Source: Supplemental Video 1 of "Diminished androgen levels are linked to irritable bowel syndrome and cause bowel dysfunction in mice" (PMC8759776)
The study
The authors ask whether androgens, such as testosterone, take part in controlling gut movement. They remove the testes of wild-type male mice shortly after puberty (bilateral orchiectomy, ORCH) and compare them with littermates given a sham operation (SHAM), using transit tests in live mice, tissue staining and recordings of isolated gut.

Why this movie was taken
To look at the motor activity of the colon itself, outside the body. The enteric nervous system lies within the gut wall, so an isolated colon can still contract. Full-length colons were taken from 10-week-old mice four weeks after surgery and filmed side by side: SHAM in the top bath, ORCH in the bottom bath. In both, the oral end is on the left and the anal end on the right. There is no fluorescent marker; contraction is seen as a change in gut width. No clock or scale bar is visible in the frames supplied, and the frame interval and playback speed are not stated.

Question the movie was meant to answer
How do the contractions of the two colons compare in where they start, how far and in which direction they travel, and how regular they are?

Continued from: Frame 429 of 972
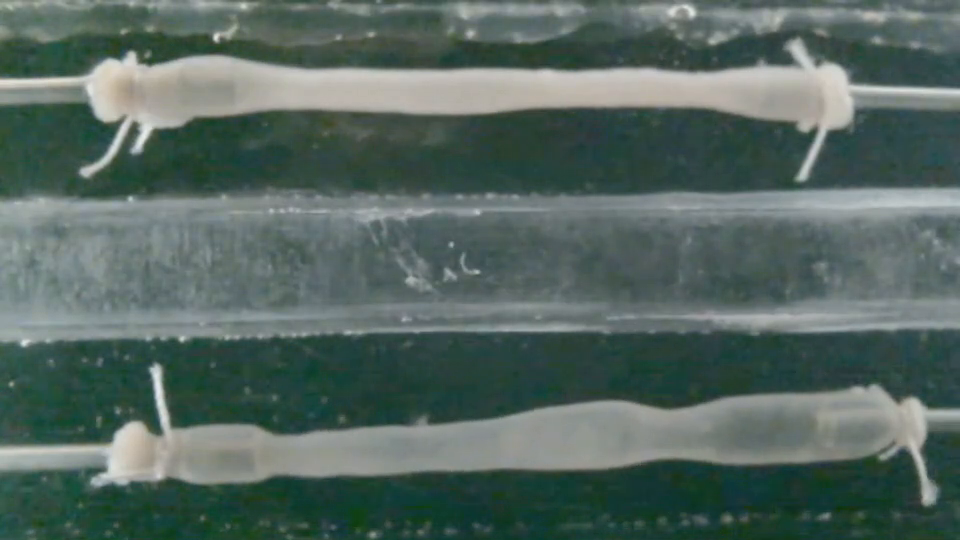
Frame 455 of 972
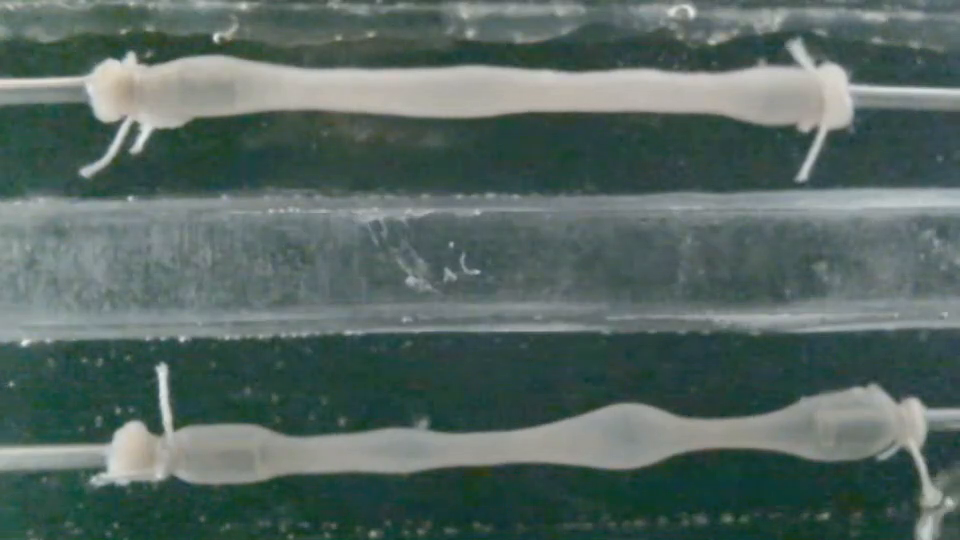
The ORCH colon contracts further at both sites, but the two zones still do not join. The distal ring deepens and lengthens anally, fastest from about frame 442, until only the outlet bulb and its tapering shoulder remain wide. Meanwhile the proximal contraction, the deepest so far, extends through mid-colon, shortening the relaxed chamber from its oral side. The chamber's peak shifts slightly anally without ballooning, so some fluid probably escapes through the still-open distal lumen or back toward the inlet. A slight swelling within the oral half suggests that proximal muscle is contracting unevenly, and the wall next to the inlet tube is already letting go from about frame 449. The proximal edge again travels anally, but into a chamber whose far side was already contracting, so distal muscle is not waiting for a wave from above. Enteric circuits in the two regions are probably excited separately or only loosely coordinated.

The SHAM colon continues a slow recovery, its mid-colon wall widening slightly while the proximal segment and a distal waist persist. No third wave is evident.

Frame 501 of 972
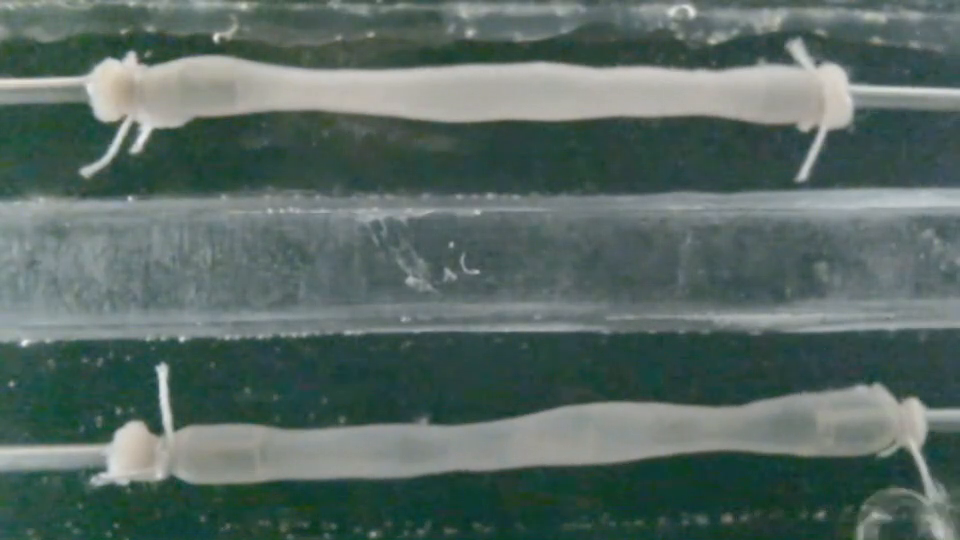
The ORCH colon ends its fourth contraction by relaxing at both sites, without the two zones ever merging into one wave. The proximal muscle lets go from its inlet end, and this release works anally until the wall beside the trapped chamber widens from about frame 475. The chamber has already shrunk by then, mostly by frame 470, with little anal shift. Its fluid has therefore probably spread back into the reopening proximal lumen, although some could leave through the narrow distal segment. Distal circular muscle stays shortened longer, widening slowly and mostly after frame 486, with a waist left before the outlet. Excitatory drive probably fades separately in the two regions, so proximal force is lost before it can empty the chamber anally. Both episodes with a trapped chamber have now ended this way.

The SHAM colon refills around mid-colon, but its distal waist tightens again slightly around frame 471 and is still clear at the end, while the segment beyond the oral bulge remains narrow. Distal muscle is probably receiving some renewed local drive during recovery. Tone also persists where both waves began, but it is not yet lengthening into a third.

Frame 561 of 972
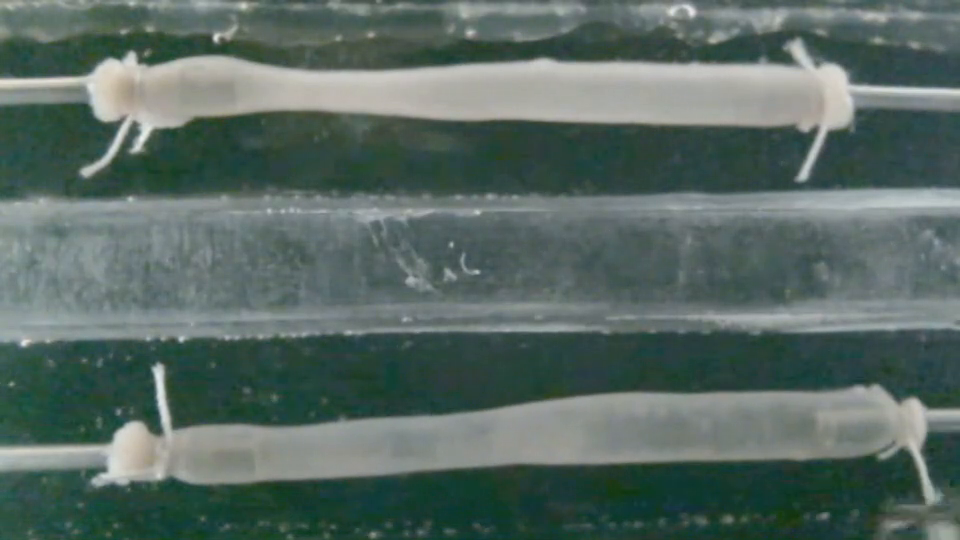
Both colons return to a refilled phase between contractions. In the SHAM colon, the last distal waist fades by about frame 541, leaving one wide chamber from mid-colon to the outlet. The segment beyond the oral bulge stays narrow and tapers smoothly into that chamber, tightening only marginally toward its anal end. This is the arrangement from which both earlier waves left, a toned proximal segment with relaxed wall ahead, so the geometry for another wave is back. The edge has not advanced, however, and a third wave is not established.

The ORCH colon completes its fourth recovery: its distal waist fades by about frame 531 at the latest, and the translucent anal half then stays broad. Its oral half is evenly wide, somewhat narrower than the anal half, with no constriction left. No ring has formed by the end, although distension has been restored, so stretch alone does not trigger contraction at once. Neural recovery or a slowly building excitatory input may set the delay.

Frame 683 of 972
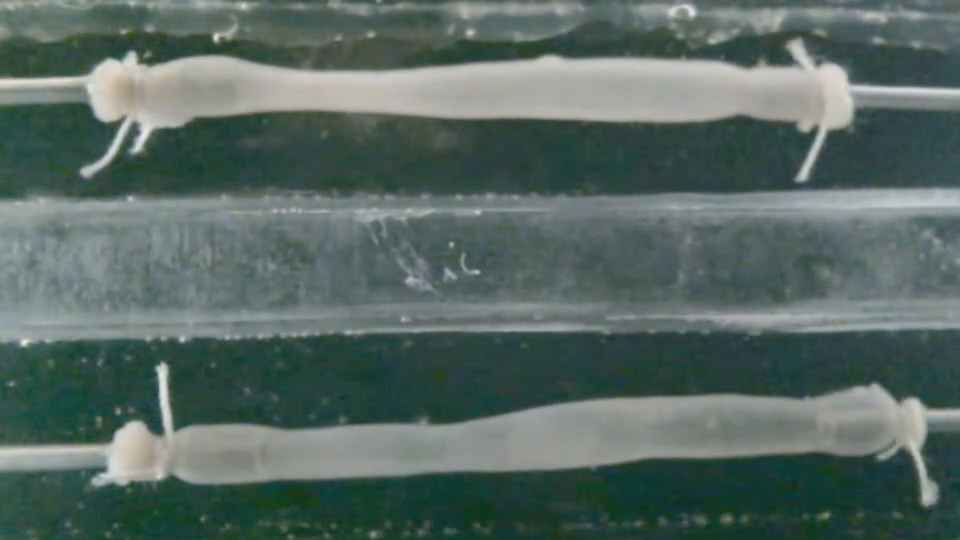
The ORCH colon goes through a fifth contraction, again with distal muscle leading. A shallow ring appears well into the anal half by about frame 599, further anally than in the fourth, while the oral half is still smooth. By frame 622 the ring is deeper and proximal muscle has shortened beyond the inlet tube, from about frame 608. Distal-first order has now occurred four times, making coincidence less likely and favouring a loose link through ascending neurons or displaced fluid. By frame 642 the proximal contraction reaches mid-colon and the trapped chamber shifts anally and shrinks. Around frame 659 nearly the whole free wall is moderately narrow, the closest ORCH has come to joining its two sites, but no deep band crosses the chamber, and emptying could account for part of this. Both zones then ease together, leaving a broad anal half; excitatory drive probably fades before the wave is complete.

The SHAM colon holds its proximal narrowing, which extends slightly toward mid-colon without launching a third wave. This pause already exceeds the gap between its first two waves, so its origin is more consistent than its timing. From about frame 663, wall just before the outlet narrows locally, probably an independent terminal contraction; passive emptying is possible.

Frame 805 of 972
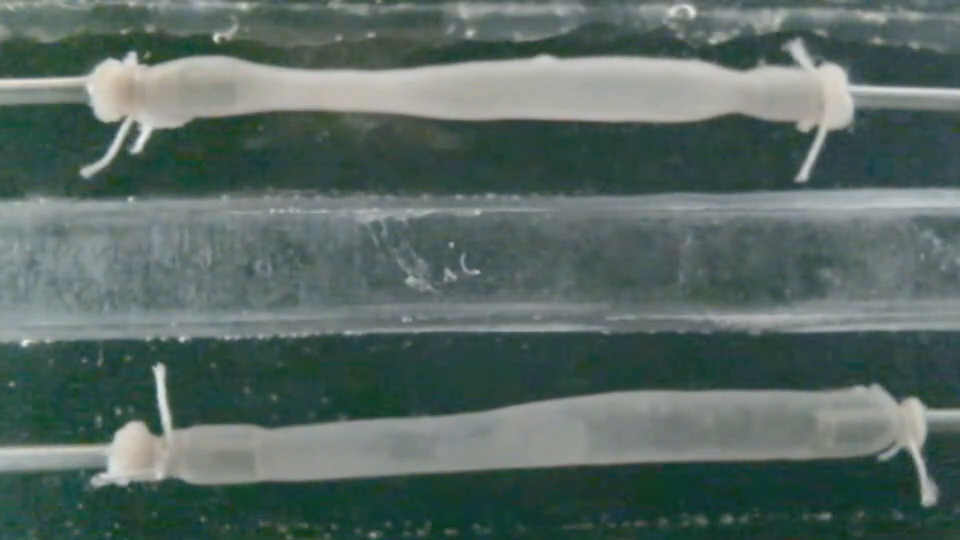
Both colons spend this interval without a propagating wave, but their resting states differ. The ORCH colon completes its fifth recovery: the residual mid-colon waist eases and the anal half is broad and translucent by about frame 721, then barely changes. Restored distension again fails to trigger a contraction promptly. The ORCH gaps between contraction onsets have lengthened progressively, and this one is already the longest, so the rhythm is slowing. Its resting anal half is slightly wider than between earlier contractions, so weaker filling does not explain this; enteric excitability could be declining in the bath.

The SHAM colon keeps its proximal segment narrow and deepens the constriction before the outlet, mostly by about frame 744. The constriction also lengthens a short way orally, then starts to ease by the end. Because the neighbouring chamber stays wide, passive emptying now looks unlikely. Slow oral spread of a local contraction is the opposite of the earlier waves and probably reflects a distal circuit acting on its own, perhaps through ascending excitation. The proximal site still launches no third wave, so SHAM timing cannot be called regular from this movie alone.

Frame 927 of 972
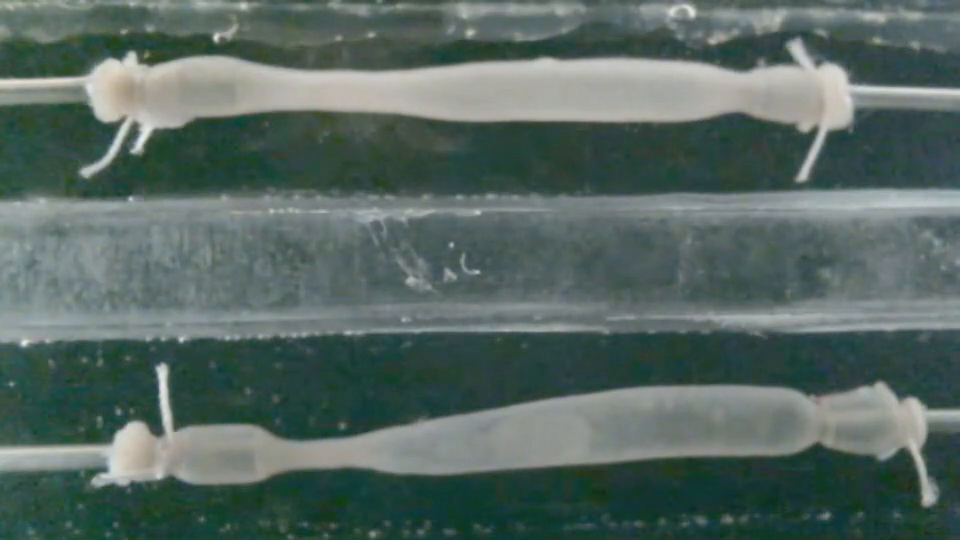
The ORCH colon starts a sixth contraction, again distal first, but its distal muscle now behaves differently. A constriction forms just before the outlet bulb by about frame 846, is tightest by about frame 860 and stays beside the tube, easing slightly toward the end, whereas earlier rings ran anally through the distal half. The site where distal contraction starts has thus moved stepwise from mid-colon to the outlet over successive episodes. From about frame 871 circular muscle beyond the inlet tube also shortens deeply, and this narrow zone creeps anally without yet reaching mid-colon. The wide chamber between them is probably being squeezed from its oral side against a raised outlet resistance. Distal-first order recurs, and the longest onset gap yet confirms a slowing rhythm.

The SHAM colon releases its terminal constriction by about frame 846, then forms a new one slightly further orally, which deepens and moves back toward the outlet. This muscle therefore contracts phasically rather than holding steady terminal tone, probably through a local enteric circuit. The proximal segment stays narrow and unchanged, and no third full-length wave has begun.

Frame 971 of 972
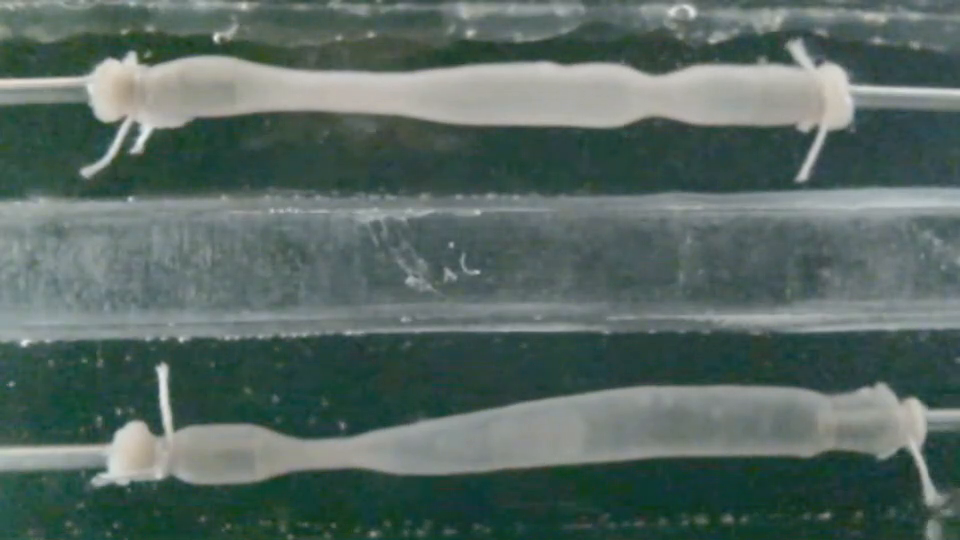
The SHAM colon repeats its local distal contraction instead of launching a third full-length wave. Its terminal constriction relaxes between about frames 937 and 961; a new ring appears further orally from about frame 945, before that release is complete, deepens through frame 971 and shifts slightly anally. The wall beyond it widens, probably as excitation ends there and fluid returns. Circular muscle is therefore probably being excited by a local distal circuit, while the proximal segment keeps its tone without advancing. SHAM distal muscle can thus start contractions too, so distal initiation is not unique to ORCH.

The ORCH colon relaxes the constriction before its outlet, which is almost gone by the end, while its proximal contraction holds and stops short of mid-colon. This reverses the release order of the fourth contraction, further evidence that the two sites are only loosely coupled.

Overall, SHAM sent two waves from proximal colon almost to the anus, then showed only local distal contractions. ORCH made six contractions, strongest or earliest distally; its proximal contractions came later and never became a deep wave through the distal half. One colon each cannot establish that androgen loss caused this.

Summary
The isolated colon moves its contents using circular muscle controlled by enteric neurons in its own wall. Known polarized reflexes excite muscle oral to a distension and relax it anally (PMC3997013), so contraction can run anally and the wall refills afterward. No clock is visible, so times are frame numbers. The bulges at both ends are wall held open over tubes. The SHAM colon sent two waves from its narrow proximal segment almost to the anal tie; their edges left around frames 140 and 331 and settled at the outlet around 214 and 396. Mid-colon relaxed first, while the proximal segment kept its tone. Such a front with the proximal part still contracted is the known long-distance contraction of mouse colon (PMC7040375). No third full-length wave followed, only local distal contractions from about frame 663; another was probably ending at frame 1. The ORCH colon showed six contraction episodes: one already under way at frame 1, then others beginning around 121, 257, 409, 599 and 841. The first two were strong only from mid-colon anally, with a shallow proximal narrowing. From the third, proximal muscle contracted deeply after the distal ring, leaving a trapped chamber. The zones came closest to joining in the fifth, around frame 659, but never formed one deep wave. The sixth ended with a proximal narrowing still held at frame 971.

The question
The movie answers partly. SHAM waves began proximally, travelled anally and crossed most of the colon (frames 140–214 and 331–396). ORCH contractions began in mid or distal colon and mostly ran anally over the distal half (frames 1–35, 121–180, 257–333, 409–465, 599–637); the sixth stayed beside the outlet tube. ORCH proximal contractions started later, moved anally, and weakened around the trapped chamber. No long retrograde wave appeared; one SHAM terminal constriction spread a short way orally (frames 663–745). SHAM was consistent in origin and path of its full waves, but its long pause after frame 396 prevents calling its timing regular. ORCH had more episodes involving large parts of the colon, with lengthening gaps and changing patterns. Counting small local contractions, SHAM was active about as often. With one colon per group, and unequal wall stretch possible, the movie cannot establish an androgen effect.

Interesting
First, in ORCH episodes two to six, distal muscle led and proximal muscle followed, and the distal starting site moved from mid-colon toward the outlet over time. This could reflect ascending neurons or fluid displaced orally. The order is fairly certain, the link uncertain. Pressure recording at both sites, before and after cutting mid-colon or blocking its nicotinic transmission, would separate these.

Second, ORCH gaps lengthened while SHAM stopped launching full-length waves. Stretch is known to raise the frequency and reach of these complexes (PMC4021129), but ORCH slowed while its resting anal half became slightly wider, so loss of filling is not a simple explanation there. Excitability may be running down in the bath, or inhibition may be changing: acute block of nitric oxide synthesis is known to shorten the intervals (PMC3796268). The slowing is visible; its cause is a guess. Constant-pressure perfusion, longer recordings, swapped baths and a nitric oxide synthase blocker would test it.

Third, the SHAM proximal segment stayed narrow between waves. It tightened before the first wave but not before the second, and later stayed narrow without launching anything. Sustained tone there may permit a wave without triggering it. I am moderately confident of tone, less so of its role. Tetrodotoxin, muscarinic or tachykinin blockers, and calcium imaging of myenteric neurons could test whether it is neural.

